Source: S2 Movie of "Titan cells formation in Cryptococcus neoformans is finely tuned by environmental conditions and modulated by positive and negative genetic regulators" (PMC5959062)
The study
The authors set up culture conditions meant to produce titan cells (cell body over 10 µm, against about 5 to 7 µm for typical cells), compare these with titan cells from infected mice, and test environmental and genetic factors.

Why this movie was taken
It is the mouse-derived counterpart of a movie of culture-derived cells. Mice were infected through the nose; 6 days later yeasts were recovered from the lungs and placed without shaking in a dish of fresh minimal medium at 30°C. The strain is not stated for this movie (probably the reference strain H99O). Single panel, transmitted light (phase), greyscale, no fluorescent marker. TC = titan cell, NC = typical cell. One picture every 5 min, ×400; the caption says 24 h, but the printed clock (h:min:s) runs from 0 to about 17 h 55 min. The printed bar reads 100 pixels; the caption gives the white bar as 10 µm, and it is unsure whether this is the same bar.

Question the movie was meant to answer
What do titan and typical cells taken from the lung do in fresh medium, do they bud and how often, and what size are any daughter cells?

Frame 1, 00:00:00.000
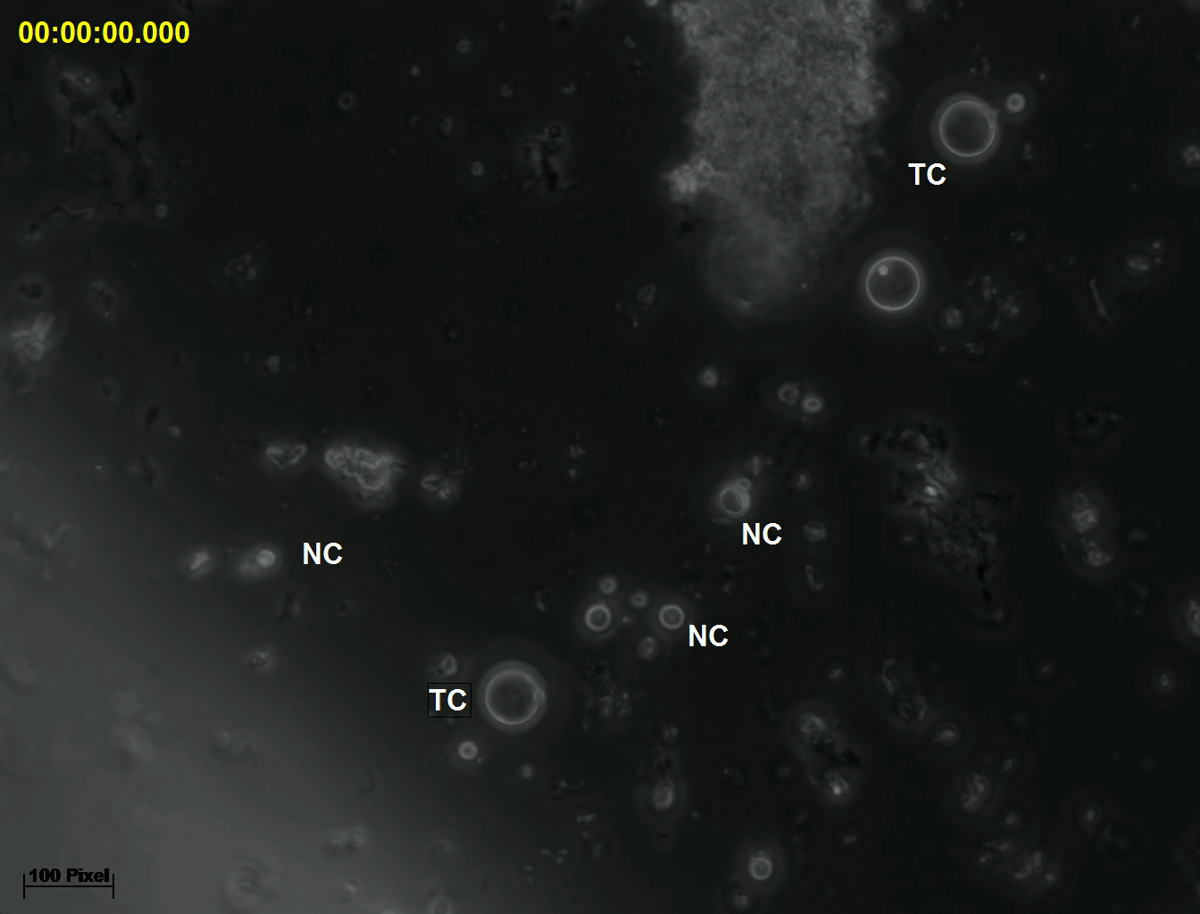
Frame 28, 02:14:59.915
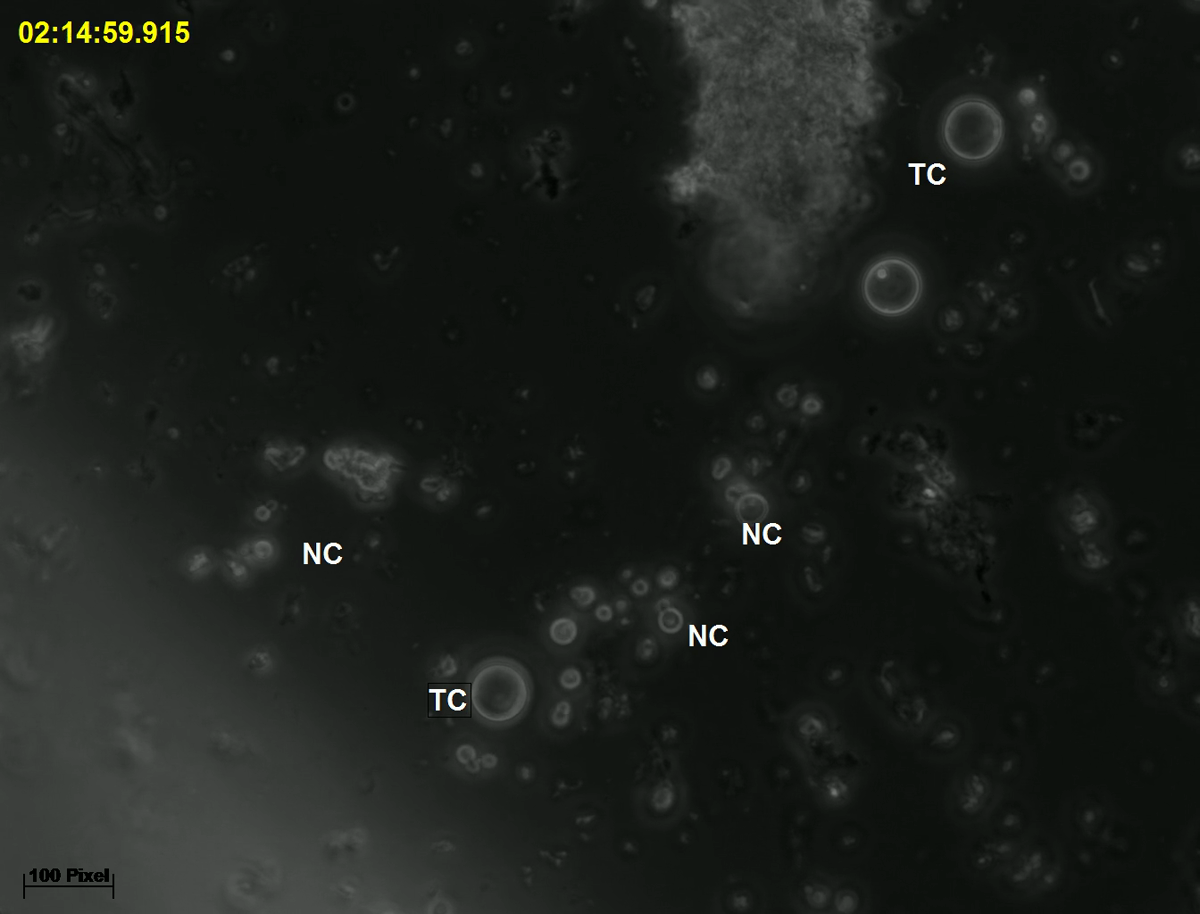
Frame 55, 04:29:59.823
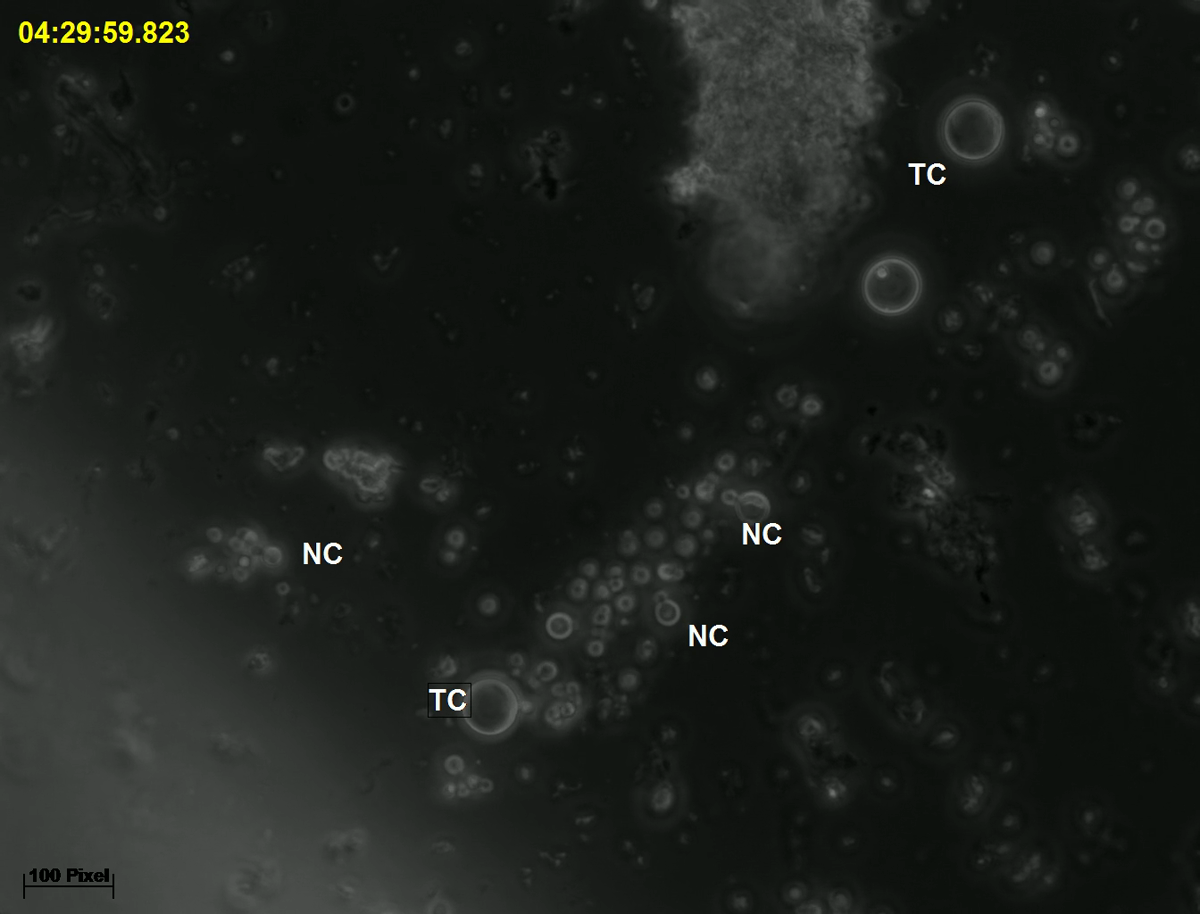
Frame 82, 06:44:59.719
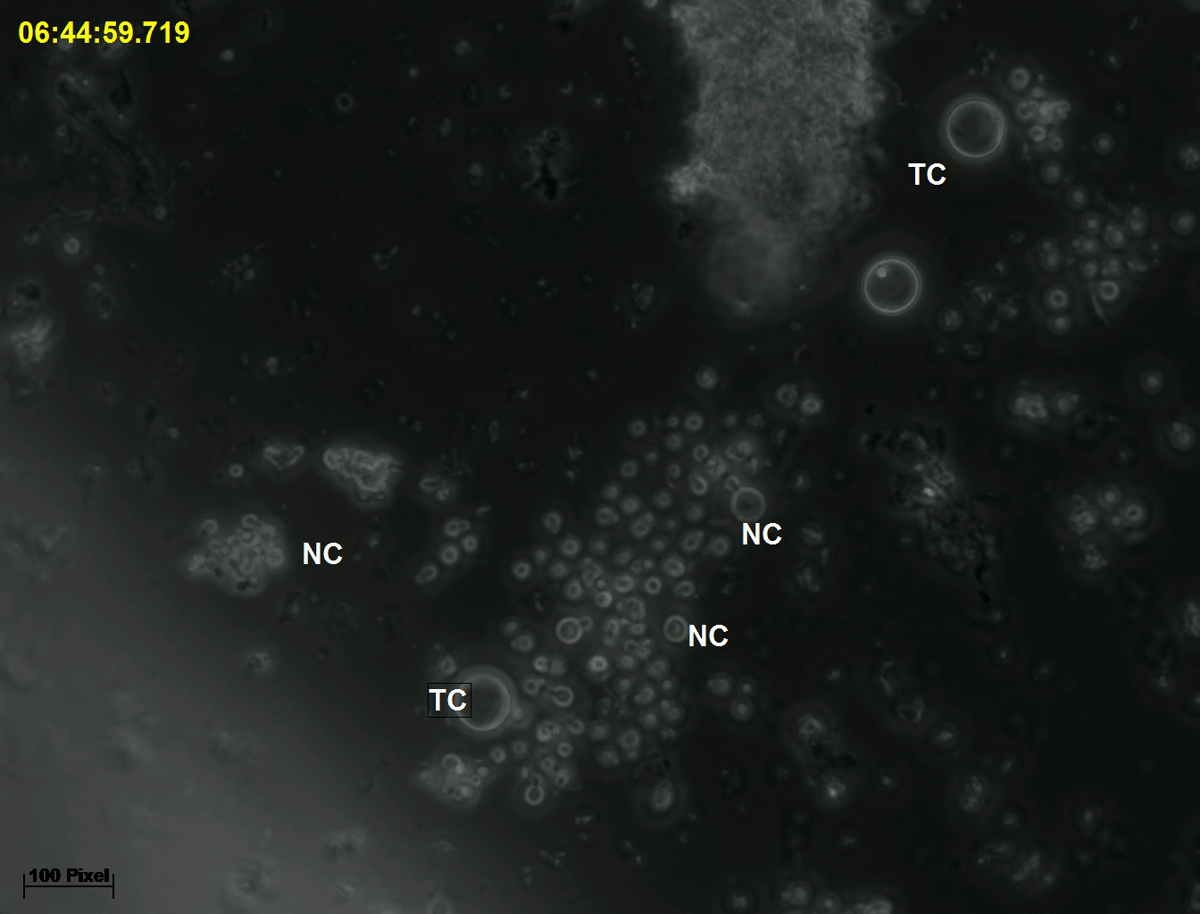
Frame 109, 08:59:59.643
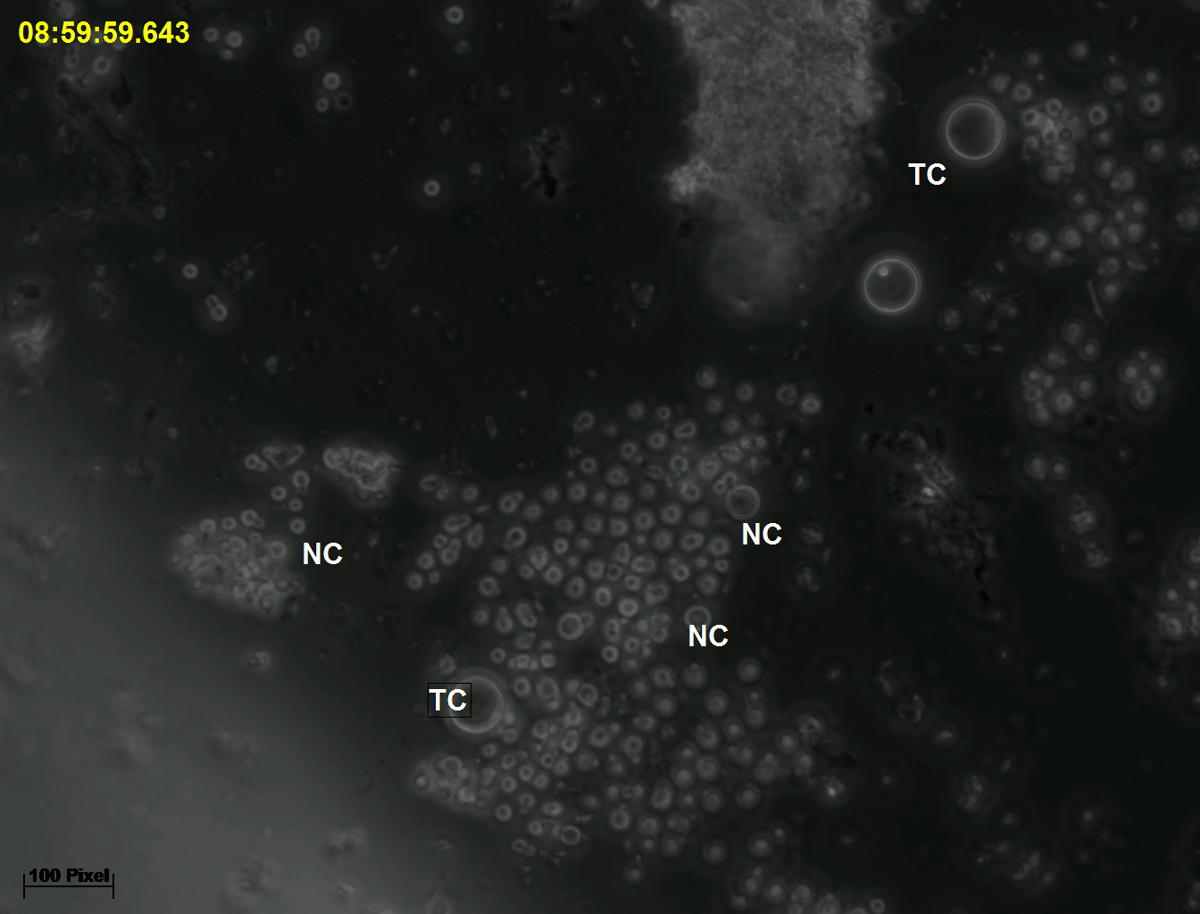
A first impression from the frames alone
Titan cells keep the division rhythm of typical cells but put only a small fraction of their volume into each daughter. The timed titan and typical mothers release daughters at nearly the same interval (about 65 to 80 min against 55 to 75 min), although the titan is about twice as wide. Titan daughters leave at about one third of the mother's diameter, so if both are near-spherical each holds only about 4% of her volume. All 16 daughters of the upper titan together would then equal roughly 0.6 of one mother volume in 18 h. A typical mother invests a much larger share of herself in each bud. Bud size and cycle time therefore seem to be set by something that does not scale with mother size, such as the neck or septin ring, a fixed bud-growth period or the secretion rate at one site. Much of the titan's volume may be vacuole, so the mismatch per unit cytoplasm could be smaller.

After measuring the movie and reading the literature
Giant yeasts bud on time with normal-sized daughters
Two giant fungal cells taken from mouse lung each released a daughter about every 70 minutes, nearly as often as two ordinary cells with about a twelfth of their volume, and the buds were of ordinary width, so each held only a few percent of the mother; the source paper already reports both the rhythm and the normal daughter size.

What cannot be decided comes first. The proposed causes (septin ring, growth timer, secretion limit) are not tested by this movie; that needs septin, vacuole and DNA markers and many mothers. The rhythms are close but not identical, the reader's volume numbers are too high for the upper titan, and one of three large cells in the field showed no budding series.

The rhythm is real and very regular. A map of brightness just outside the upper titan's wall gave sixteen releases, with 15 of 15 intervals at 65-75 min (mean 67.7), all from one site. The lower titan gave nine usable intervals with mean 72 min. Of two typical mothers, the right one averaged about 67 min and the left about 61 min, its last four cycles being 55-60 min, shorter than any titan interval. In the culture-derived movie S1, two of three traced titans gave intervals of 56-74 min.

The size claim holds in direction. Titans are about 60 px wide, typical mothers 26 px, a roughly 12-fold volume difference. Measured with one operator near release, bud width was 13.3 px (median, 8 events) and 15.6 px (7 events) for the titans and 15.0 px (9 usable of 13 events) for typical mothers. Both titans kept the same radius over nine hours. Each daughter is therefore about 1-2% of the upper titan and 2-5% of the lower one, against about 20% for a typical mother. The sixteen upper daughters total about 0.2-0.3 of a mother volume, not 0.6. Two measurements point to some scaling with size: released daughters of the lower titan were 18.5-20.7 px, and an S1 titan released a daughter of about 0.4 of its width.

The simplest reading is that budding titans run a near-ordinary cycle and make an ordinary-sized daughter; the small fraction is then arithmetic. A large vacuole (Fig 1A) would reduce the mismatch per cytoplasm. A daughter-based size or genome requirement is at least as plausible as the proposed neck or timer limits.

The source paper already plots equal in vivo budding rates (Fig 1E) and states that titan daughters are normal-sized; Fig 3 adds no bud size or rate. Zaragoza and colleagues reported in 2010 that giant cells make smaller cells at replication rates similar to in vitro cells, always from the same site. What remains new is only the volume bookkeeping on four mothers. It is a sound, largely known observation.

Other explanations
1) Vacuole fills much of the titan, so the share per cytoplasm is less extreme: Fig 1A shows a large vacuole and peripheral cytoplasm; untested in this movie; about 0.7 as contributor. 2) Daughter-based requirement (normal size or one genome): titan daughters are described as typical-sized and haploid or aneuploid; about 0.4, untested. 3) Fixed bud-growth period or single-site secretion limit: fits equal period and width; about 0.3, untested. 4) Neck or septin ring size: about 0.15, no data. 2-4 can coexist. 5) Optical artefact: halo and defocus change fractions about twofold but do not turn 20% into 1-5%; about 0.05. 6) Selection: labelled titans are those that bud, 1 of 3 large cells did not; this limits the claim to budding titans.

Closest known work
Nearest: PMC5959062 (source; opened): same rhythm and normal daughter size, with no volume budget. PMC2887474, Fungal cell gigantism 2010 (opened): lung giant cells 'produced smaller cells in agar at replication rates similar to those observed in vitro', buds always from the same site, not all giant cells produced daughters after 24 h; no paired timing or volume share in the passages read. PMC5959070 (opened): contrasts yeast daughters proportional in size with small (5 um) titan daughters. PMC2887476 (opened): small titan daughters, suggested haploid. PMC8510536 (opened): typical-sized 1C or aneuploid daughters, mitosis in titans much like ordinary cells. PMC4620463 tried, not in the open collection. PMC4429581 seen only in a search listing. Left as new: only the measured share (1-5% against about 20%) on 2 titans and 2 typical mothers.

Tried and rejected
S1 tracking from wrong coordinates discarded, redone. Unlabelled large cell first mis-centred, redone. Typical-mother diameters in a check were wrong; a check used. Late lower-titan automatic releases (35 and 95 min gaps) excluded for crowding. In a check, typical bud widths at left 23, 37, 49 and right 68 rejected. One S1 titan gave unusable timing. The 0.6 mother-volume total was rejected. Reading the 100 px bar as 10 um was rejected, since a titan would then be about 6 um.

